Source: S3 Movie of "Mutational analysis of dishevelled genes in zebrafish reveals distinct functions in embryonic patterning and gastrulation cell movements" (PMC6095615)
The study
The authors use TALEN genome editing to make zebrafish lacking different combinations of maternal and zygotic dvl2 and dvl3a, which encode Dishevelled proteins of the Wnt pathways, and examine embryonic patterning and gastrulation movements.

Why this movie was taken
It is one of four films comparing lateral cells in a wild-type embryo, a zygotic trilobite/vangl2 mutant and two dvl mutants. This embryo is Zdvl2;MZdvl3a: it has no zygotic dvl2 and neither maternal nor zygotic dvl3a; its mother carried one normal dvl2 copy. It is a single panel of a live, unlabelled embryo in agarose, seen by differential interference contrast (grey). The notochord lies towards the right side. Coloured dots and lines mark individually tracked cells and their paths; the colours only tell tracks apart. Filming was at 90% epiboly. The methods state one image every 30 s for 60 min, but the file has 61 frames, so the interval per frame is unsure. No clock or scale bar is printed.

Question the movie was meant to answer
How do lateral cells move relative to the notochord in this mutant, in what direction and along what kind of path?

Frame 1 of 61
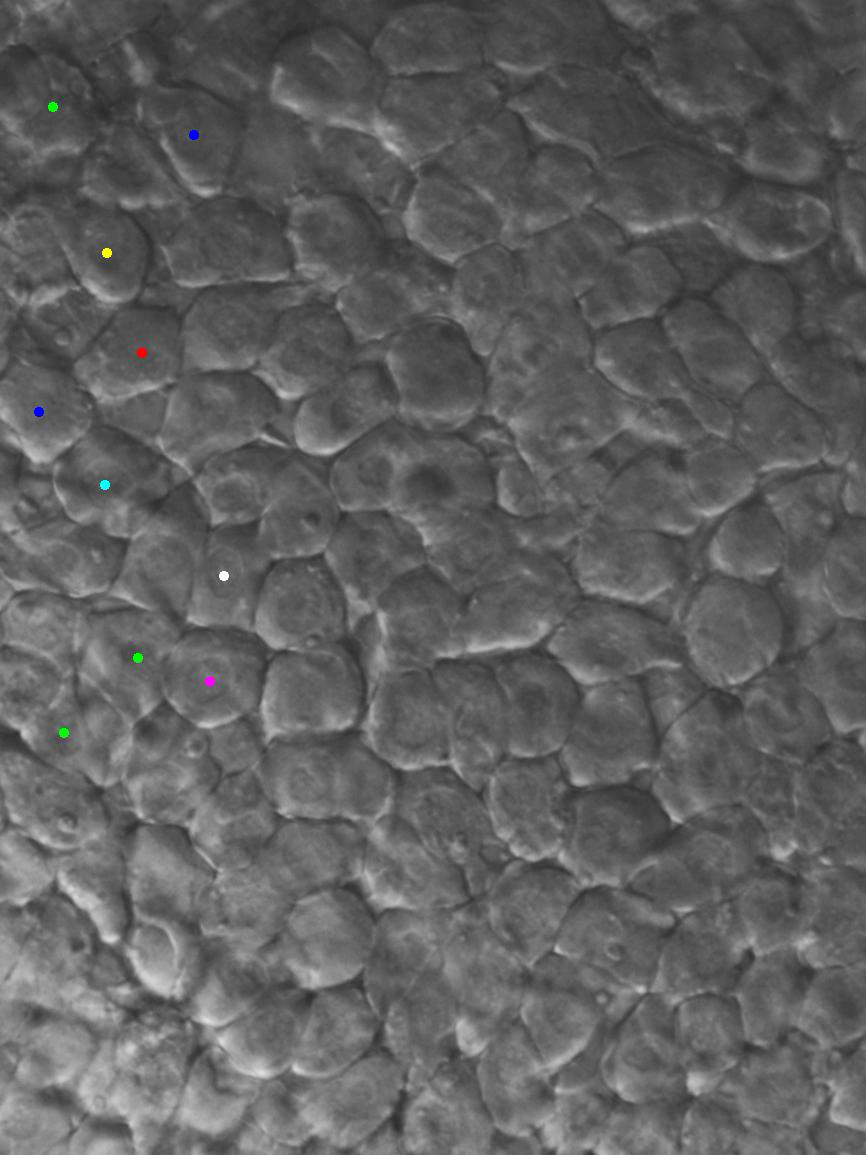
These are lateral cells of a zebrafish gastrula at 90% epiboly, probably mostly mesoderm, beside the forming notochord. In wild-type embryos such cells converge on the dorsal midline: they migrate individually, then elongate mediolaterally, pack tightly and intercalate, narrowing the body axis while lengthening it. Wnt/planar cell polarity signalling aligns this behaviour. Non-canonical Wnts act through Frizzled receptors, Dishevelled relays the signal inside the cell, and Vangl2 helps set the polarity; Rho-family GTPases and actomyosin then direct protrusions and adhesion.

This embryo cannot make new Dvl2 and lacks both maternal and zygotic Dvl3a, but its heterozygous mother could still load dvl2 mRNA and protein into the egg. The movie therefore asks whether that remaining supply, with any other Dvl paralogues, is enough to steer cells toward the notochord along straight paths.

At this starting point the cells form a continuous but irregular population. Most are rounded or polygonal, several with visible nuclei, and the few elongated ones share no obvious axis across the field. That fits weak mediolateral polarization, although cells this lateral may normally still be rounded. Ten cells on the side far from the notochord are marked; without paths yet, their direction and speed are unknown.

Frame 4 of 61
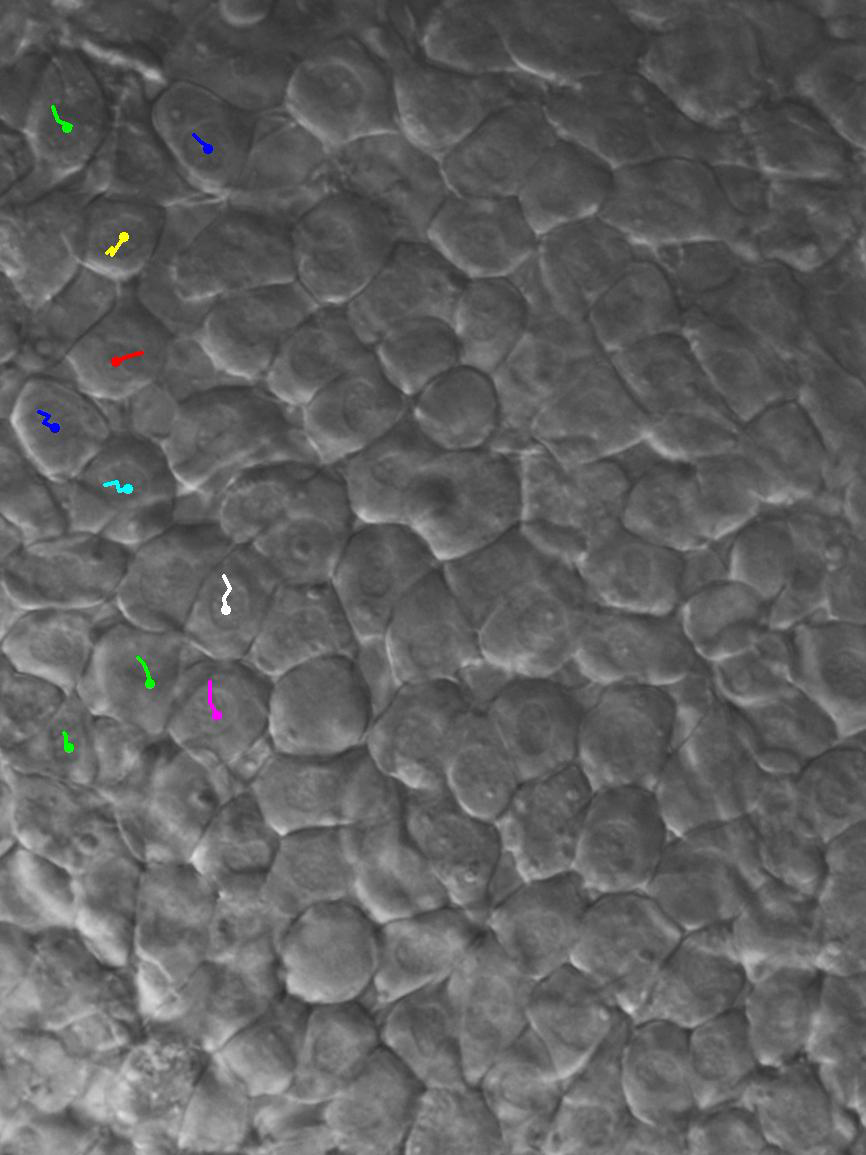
The lateral cells are motile but poorly coordinated: neighbours in the same small patch are already taking different courses. Nine of the ten tracked cells gain some ground toward the notochord, but the group farthest down the field moves mainly parallel to it. One cell makes no medial headway: its marker steps away from the notochord, although most of that is the mark settling onto the middle of the cell, and its body hardly moves. The cells nearest that one zigzag, reversing or turning between frames. Each marker has shifted by only about a third of a cell diameter or less.

Untracked neighbours, including large round cells nearer the notochord, shift in roughly the same oblique direction. Part of the common movement is therefore probably tissue flow or embryo drift, leaving less net migration by individual cells. The cell that stays behind is at least not carried along like its surroundings.

The cells stay rounded or polygonal, without a shared mediolateral axis. One possibility is that too little Dishevelled activity remains to stabilise protrusions on the notochord-facing side, so cells probe and turn. Three intervals are too few to distinguish this from the normal meandering of early lateral migration.

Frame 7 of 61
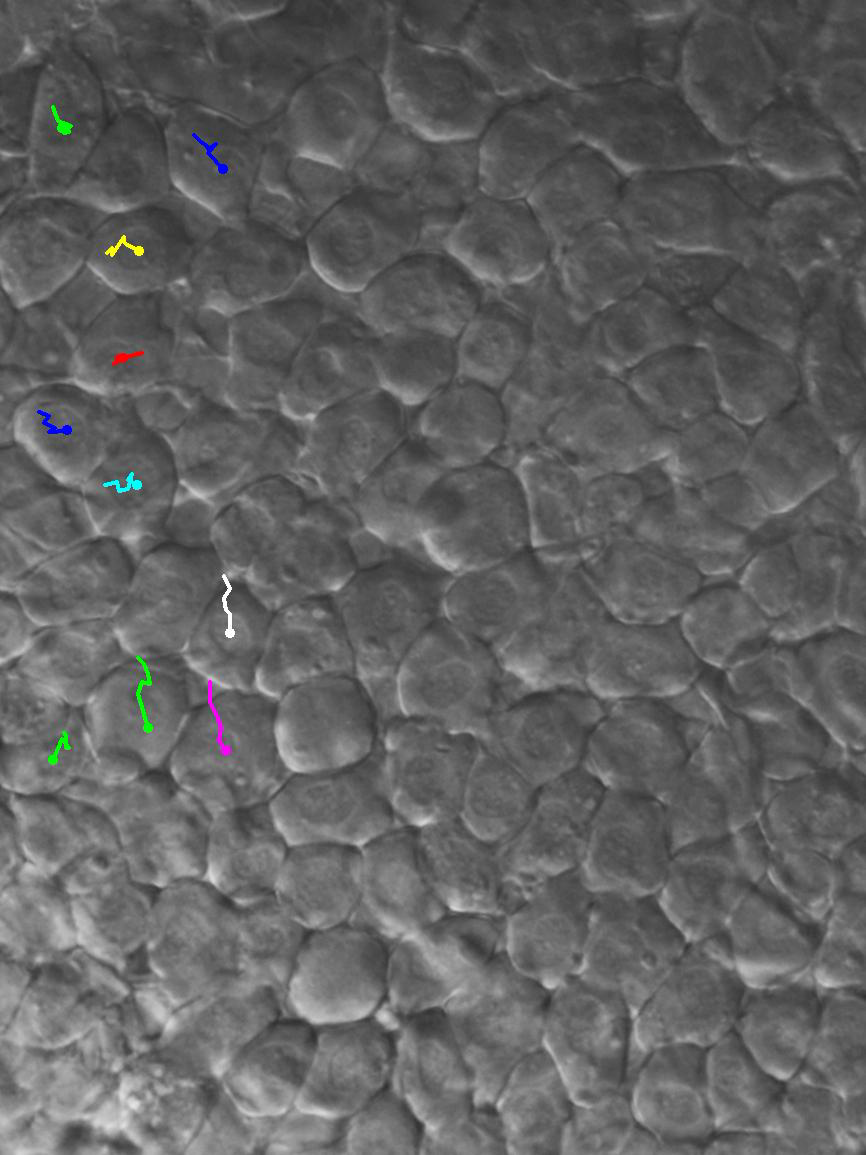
The cells keep moving, but they do not hold a heading. The most lateral cell of the lower group, which had been gaining medially, now reverses and retreats. The uppermost tracked cell stalls, the cell that made no headway before stays almost in place, and others make brief detours before resuming. Cells in the middle of the tracked group gain a little ground medially, whereas three lower ones travel mostly parallel to the notochord.

Three large, smooth cells without a visible nucleus, probably rounded for mitosis, now stand out among the untracked cells. Such cells usually withdraw protrusions, so they should largely be carried passively. The two beside and below the lower group shift along the axis by roughly half as much as the fastest tracked cells, which supports a shared tissue or embryo movement plus some movement of the cells' own.

Repeated turning by different cells suggests that motility persists while directional bias is weak, possibly because residual Dishevelled cannot stabilise medial protrusions. Protrusions are not resolved here, and small tracking errors could exaggerate the zigzags.

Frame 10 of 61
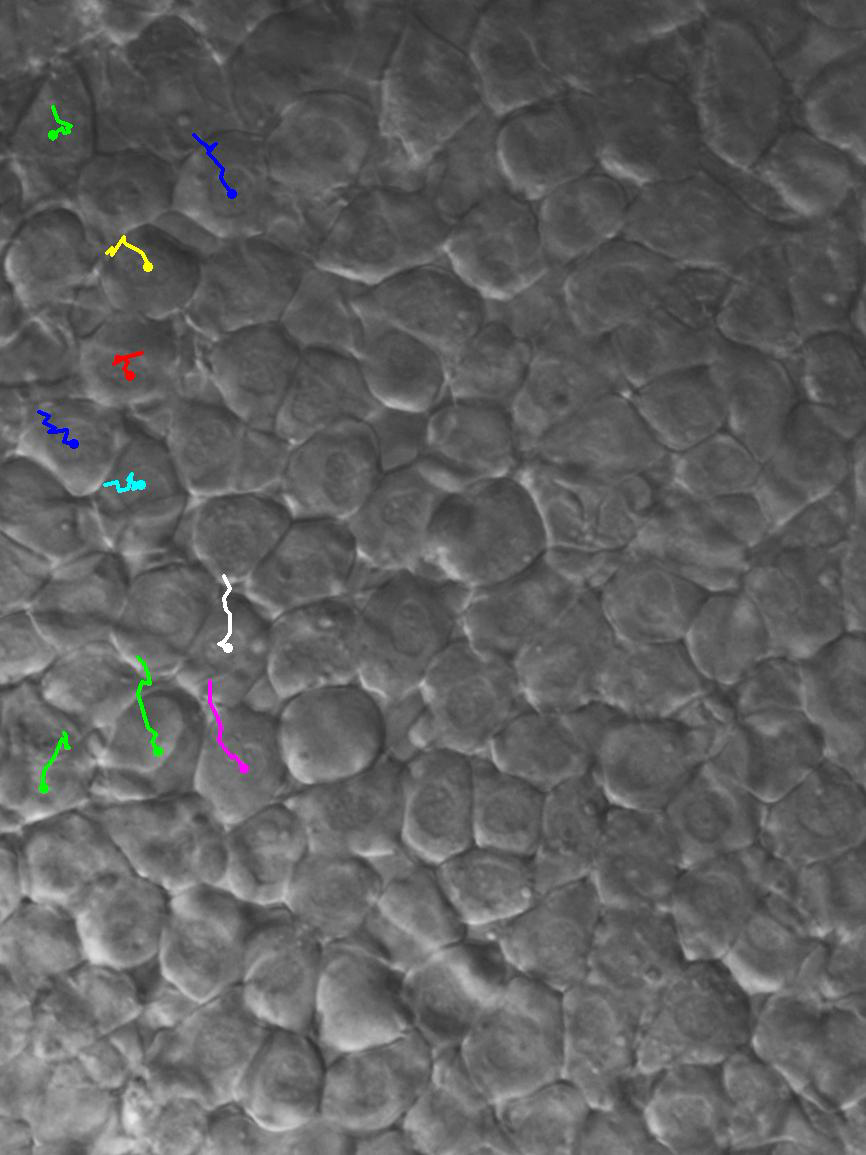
The cells are still motile, but much of their travel now runs along the notochord, and they gain little ground toward it. The most lateral cell of the lower group remains among the fastest movers, but almost all of its run is along the axis, with its marker still slipping slightly laterally. The uppermost cell also edges laterally, erasing its earlier medial gain. The cell that had stayed in place starts to move, mainly along the axis and only slightly toward the notochord.

The mitotic-looking cell beside the lower group stays round and shifts only slightly medially and along the axis. If it reports passive drift, several tracked cells' medial steps are barely larger than drift; only its immediate lateral neighbour clearly exceeds it. The round cell below it becomes wedge-shaped, which may mean that it is elongating to divide, so it is no longer a safe marker of passive movement.

Motility is therefore probably intact while medial bias is weak, consistent with limited Dishevelled signalling. Without the wild-type comparison, normal variability at this lateral position remains possible.

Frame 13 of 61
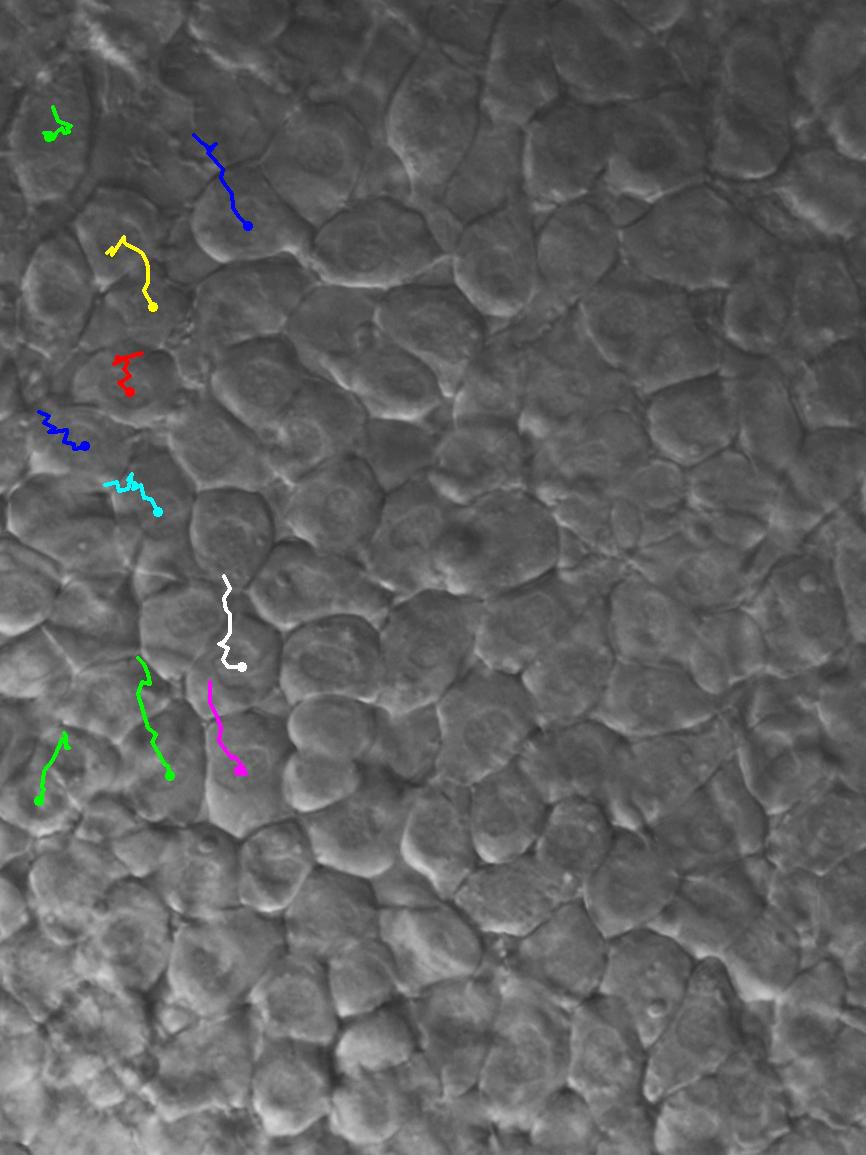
Two cells divide, confirming that the smooth round cells were preparing for mitosis. The one below the tracked group pinches into two daughters first, so its wedge shape was elongation before division. The round neighbour just medial to the lower tracked group then squares off and furrows into two daughters. Both pairs lie roughly in line with the notochord. A third smooth cell, farther medially, begins to lengthen across the axis instead. In wild-type dorsal epiblast, Wnt/PCP signalling helps orient divisions along the animal-vegetal axis (PMC7335183); these cells are probably mesoderm, and so few divisions cannot show whether any such control remains.

The tracked cells still travel mainly along the axis. Six gain some medial ground, only one of them moving mainly medially. The tracked neighbour of the second dividing cell, previously a fast mover, nearly stops; crowding by that cell may block it, but a lost heading is equally possible. The uppermost cell stays stalled, and the most lateral lower cell moves slowly along the axis without gaining ground. Directional bias remains weak and uneven.

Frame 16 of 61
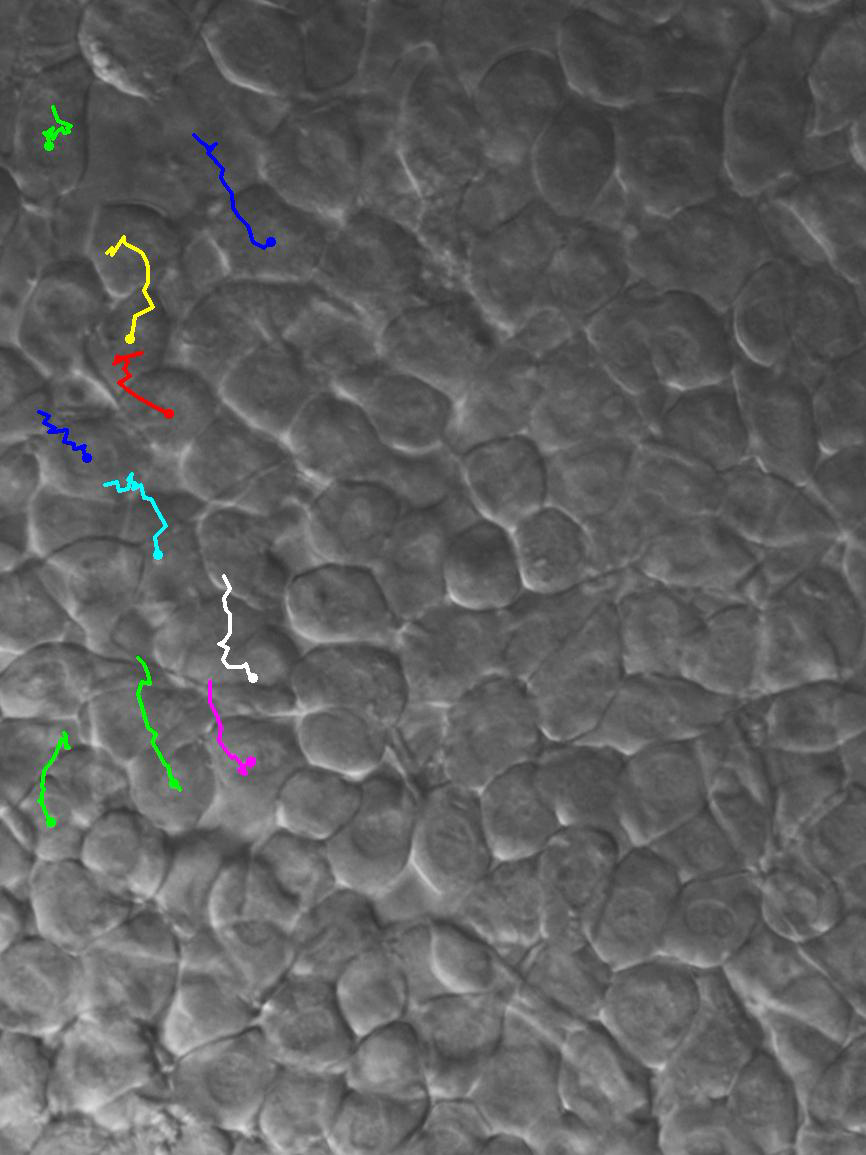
The lateral cells keep exchanging headings, so brief medial runs do not add up to steady convergence. Two cells in the upper half of the tracked group now move mainly toward the notochord; one, which had been meandering, makes the largest medial gain. Its closest neighbour toward the upper end travels mainly along the axis, and its marker slips laterally although its body does not clearly retreat, while another advances medially and then loses that gain. The most lateral lower cell stops losing ground and turns slightly toward the notochord. Neighbours therefore still differ in heading, probably because each responds to local contacts while the shared directional bias stays weak.

The daughters beside the lower group remain in contact, their line tilting slightly off the axis. Their tracked neighbour still only jitters, so the parent's rounding alone does not explain its stall, though the daughters may block it.

Farther medially, the third smooth round cell, which had been lengthening across the axis, now gives way to two rounded cells side by side along that line. Focus shifts as they separate, but the preceding elongation makes this a probable division, and it is at right angles to the other two.

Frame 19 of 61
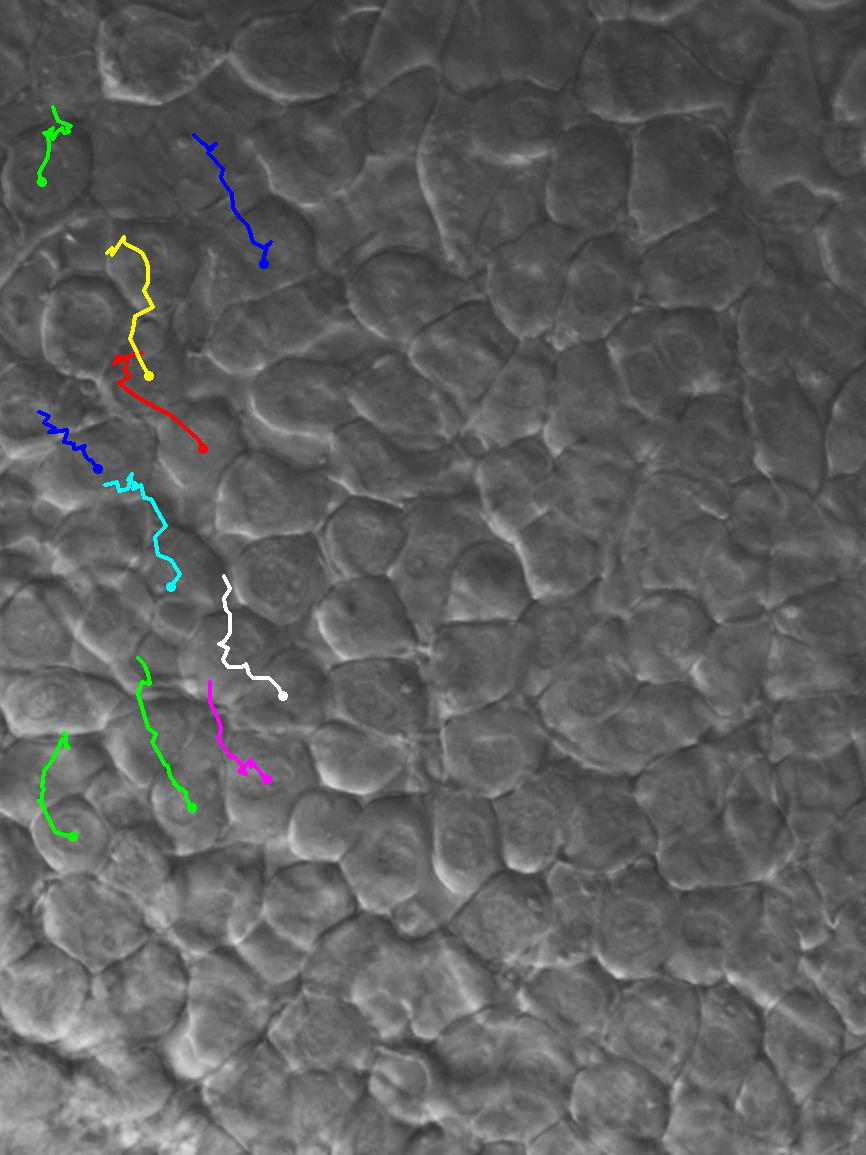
The tracked cells are now moving more coherently toward the notochord, so some directional bias does survive in this mutant. Eight of the ten gain medial ground, all with movement along the axis. The most lateral lower cell completes its turn and heads medially, and the stalled neighbour of the divided cell resumes the same course. The two uppermost cells instead travel along the axis and edge laterally, and another cell makes a brief lateral turn at the end of its medial run.

The two daughters and nearby untracked cells also shift medially, so part of this advance is shared. Some cells farther toward the notochord seem to move less, which would suggest genuine tissue convergence rather than embryo drift alone, although focus changes limit that comparison. The daughters, still in contact, may have released their neighbour by moving ahead of it.

The cells remain rounded or polygonal without a shared mediolateral axis. Residual Dishevelled probably permits bouts of medial migration without keeping every cell on course.

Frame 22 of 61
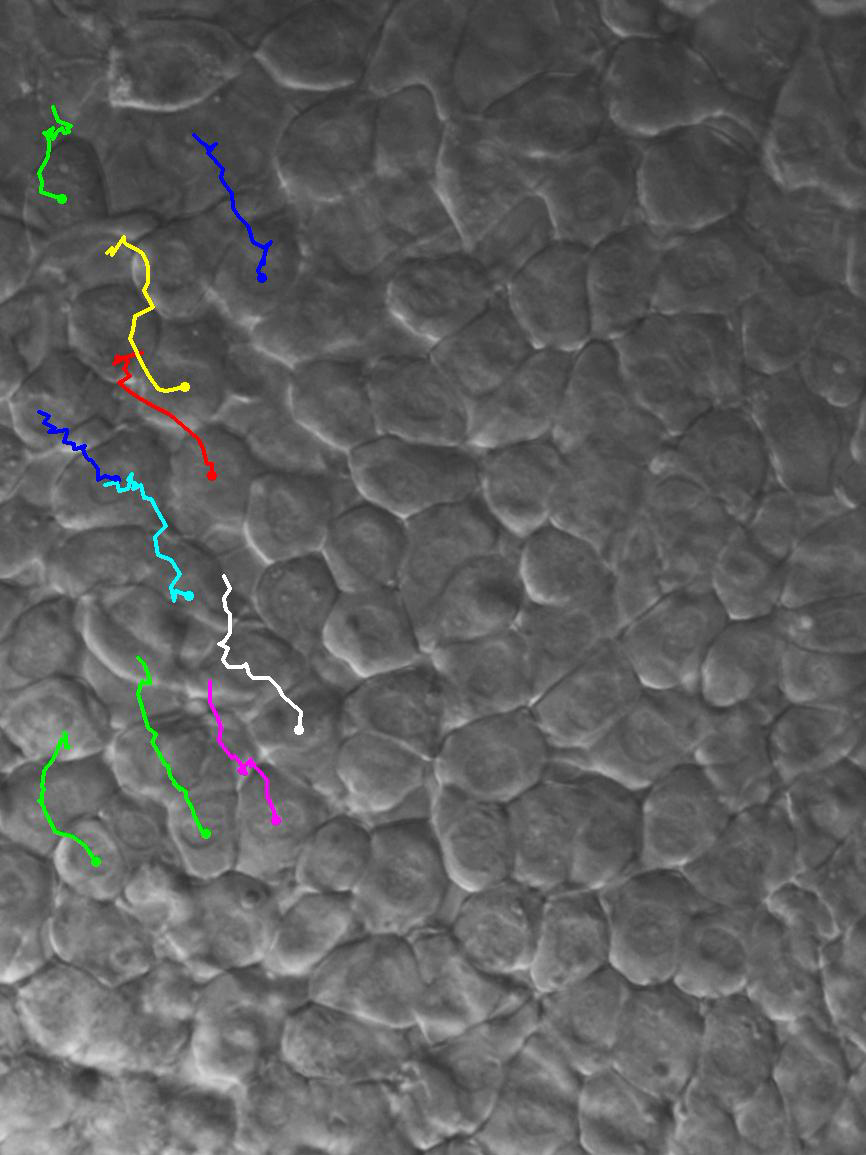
The medial bias now reaches more cells, with nine of the ten tracked cells closer to the notochord, but they converge obliquely and unevenly. The uppermost cell stops its lateral drift and turns medially, and its neighbour toward the middle of the group turns sharply onto a medial course, making the largest medial gain. The lower medial cells do the opposite, bending into travel mainly along the axis. Only the upper medial cell still edges laterally.

Much of the upper group's advance is probably shared: untracked cells there, including some much nearer the notochord, shift medially by similar amounts. That weakens my earlier suggestion of genuine convergence, since embryo drift could explain it. Drift alone cannot produce the different headings lower down.

The middle cell of the lower group stays elongated close to the notochord axis, not mediolaterally. Squeezing by neighbours or its own direction of travel could cause this; either way, it shows no sign of PCP-type mediolateral alignment.

